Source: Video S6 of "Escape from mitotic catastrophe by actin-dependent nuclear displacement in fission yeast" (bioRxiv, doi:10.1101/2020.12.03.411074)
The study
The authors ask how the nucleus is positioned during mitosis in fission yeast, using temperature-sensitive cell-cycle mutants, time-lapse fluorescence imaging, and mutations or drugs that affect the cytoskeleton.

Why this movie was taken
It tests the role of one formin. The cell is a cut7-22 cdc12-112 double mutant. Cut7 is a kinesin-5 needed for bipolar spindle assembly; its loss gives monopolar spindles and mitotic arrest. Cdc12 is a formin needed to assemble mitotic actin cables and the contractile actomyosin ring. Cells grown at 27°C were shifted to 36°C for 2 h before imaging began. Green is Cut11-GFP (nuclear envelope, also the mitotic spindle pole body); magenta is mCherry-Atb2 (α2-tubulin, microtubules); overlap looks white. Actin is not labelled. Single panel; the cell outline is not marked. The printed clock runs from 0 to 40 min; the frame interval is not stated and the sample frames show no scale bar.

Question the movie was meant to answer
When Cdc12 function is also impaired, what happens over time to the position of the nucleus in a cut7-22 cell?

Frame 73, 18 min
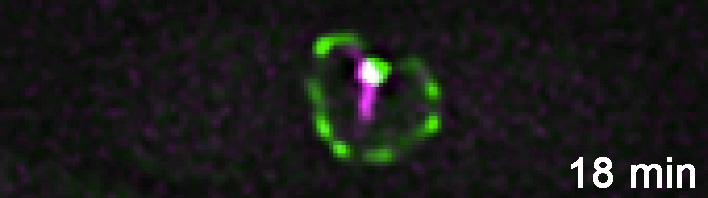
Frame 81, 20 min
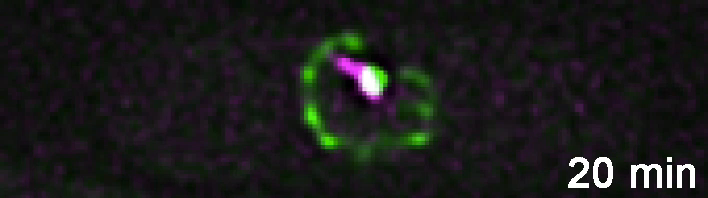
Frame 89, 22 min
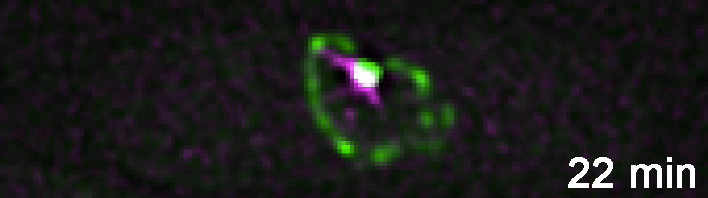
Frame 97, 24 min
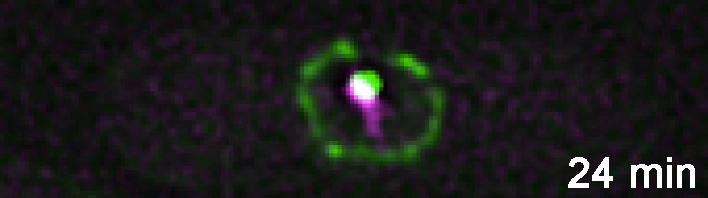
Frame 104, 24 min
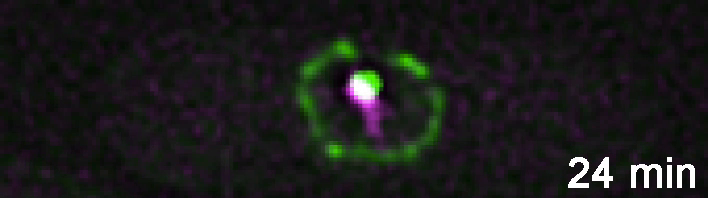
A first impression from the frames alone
The rim stays open beside the deeply placed pole, favouring a cleft over a rolled nucleus. Seen: the pole starts at the nuclear edge and ends near the projected middle. From 18 min most time points show a break in the Cut11 rim facing the pole, still present at 38-40 min. Cut11 runs from a shoulder down toward the pole at 28 min, and along the inner side of a lobe at 36 min. Inference: if the nucleus had simply rolled so that the pole lay on its upper or lower face, the equatorial rim should close. A lasting opening with inward-running sides fits a funnel-like invagination with the SPBs at its tip. The pole stays deep at 34-38 min with no long inward arm visible, so continuous pull by such an arm does not explain it. The dark processing halo around the bright spot could hide part of the rim, so this is suggestive only.

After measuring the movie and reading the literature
Spindle poles may sit in a nuclear cleft
In one yeast cell stuck in mitosis with a one-ended spindle, the outline of the nucleus stayed open above the inward-shifted spindle poles at all seven of the last time points, as if the envelope had folded inward there, but no three-dimensional image was available to prove a fold.

In fission yeast the nuclear envelope stays closed in mitosis and the spindle pole bodies (SPBs) sit in it (established). SPBs seen near the middle of a nucleus mean either that the nucleus has turned, so that they lie on its upper or lower face, or that the envelope has folded inward with them. The first reader used the open rim to choose. The deciding tests, unprocessed stacks and a luminal or nucleoplasmic marker, could not be run here.

The observation holds for this one cell of 21 distinct images. Pole depth below the nuclear hull rises from 0.32-0.66 um at 0-16 min to 0.95-1.55 um at 28-40 min. A rim gap facing the pole is present at 10 of 12 time points from 18 min and 7 of 7 from 28 min, while the opposite rim is intact. It is absent at 18 and 22 min, and gaps before then lie inside the halo. Scale is inferred from the figure bar.

The dark processing halo was the main worry. Clipped pixels end by about 0.75-0.9 um from the pole, whereas late gap midpoints lie at 0.84-1.44 um. So clipping alone does not make the late gap, although a shallower halo is possible and a faint signal crosses the gap. Membrane next to the pole is hidden, so a wall reaching the SPB is not shown. Inward-curling shoulders at 28 and 36 min are judged by eye.

Other movies are mixed. None of five shows a persistent gap. Facing gaps occur at 11/21 time points in the rng3-65 cell and 12/20 in the myo2-E1 myo51 cell, the latter with eight gaps elsewhere. In cut7-22 alone the contour runs into a notch with the pole at its apex at about 20-25 min, but is closed round the pole earlier. A cut7-22 cdc7-24 cell shows a central pole inside a closed rim, as a roll would.

I judge a cleft most likely in this cell late on (about 0.6, inference). A roll predicts a closed rim. A Cut11-poor or out-of-focus patch, or a real hole, is the stronger rival, since Cut11 becomes beaded in this genotype (Fig. S2D). The force is untested: short or out-of-plane microtubules, or a slowly relaxing fold, are not excluded.

The paper prints this cell in Fig. 2D, open side visible but unannotated; the passages read treat position only. The nearest work opened reports envelope ruffling and fission without spindle microtubules. What would be new is an opening that faces inward-moving SPBs in a monopolar cell; eight searches found no description of it, but coverage was limited.

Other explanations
1. Rolled nucleus, SPBs on the upper or lower face of a convex nucleus (about 0.13 for this cell late on). For: S10 and early S2 show closed rims round a pole. Against: predicts a closed rim; gap is at 7/7 late time points.
2. Processing halo alone (about 0.08 late; likely before 18 min). For: black clipping round the spot, unknown processing. Against: clipping ends by 0.75-0.9 um, gap midpoints at 0.84-1.44 um. It may widen the gap and hides its walls.
3. Cut11-poor or out-of-focus patch, or a true opening in the envelope (about 0.19). For: Cut11 is beaded in the double mutant in Fig. S2D, 8 off-axis gaps in S8, faint residual signal across the gap. Against: in S6 after 18 min all gaps but one face the pole, with inward-curling shoulders by eye.

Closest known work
Nearest opened: PMC2953530 (by keyword). Cut11-GFP envelope ruffles and pinches into two when mitosis proceeds without spindle microtubules. Same: envelope deforms in mitosis without a bipolar spindle. Left as new: an opening that faces the SPBs as they move inward in a monopolar cell.
PMC7814194 (published version of the source, opened by keyword): same experiments; the passages read do not describe a notch. A check returned no match even for 'envelope', which the text contains, so that negative is unreliable.
PMC1993828 (by keyword): outward tethers from spindle ends lacking an SPB; ends retaining an SPB do not deform the envelope. Differs in direction and spindle type.
PMC5442317 (by keyword): Cut11-GFP with monopolar spindles; no passage on indentation found.
PMC4728079 (by keyword): envelope expansion in mitosis; no match for cut7, monopolar or invagination.
PMC7290485: seen in search only, not opened.

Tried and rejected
Cartesian left/right gap measure gave near-zero gaps at several late times because low-threshold pixels near the spot closed it; replaced by an angular outer-band measure. Gaps before 18 min rejected as evidence (inside the halo). A fixed upward column was used as the outward direction; in S7 it showed 17-53 counts at 0.75-1.05 um, but the pole faces left there late on, so it is not a valid gap test for S7 and was used for S6 only. Specificity to cdc12 loss rejected. Tracing membrane to the SPB abandoned. S2, S5 and S10 not quantified because envelope and microtubules share a colour.

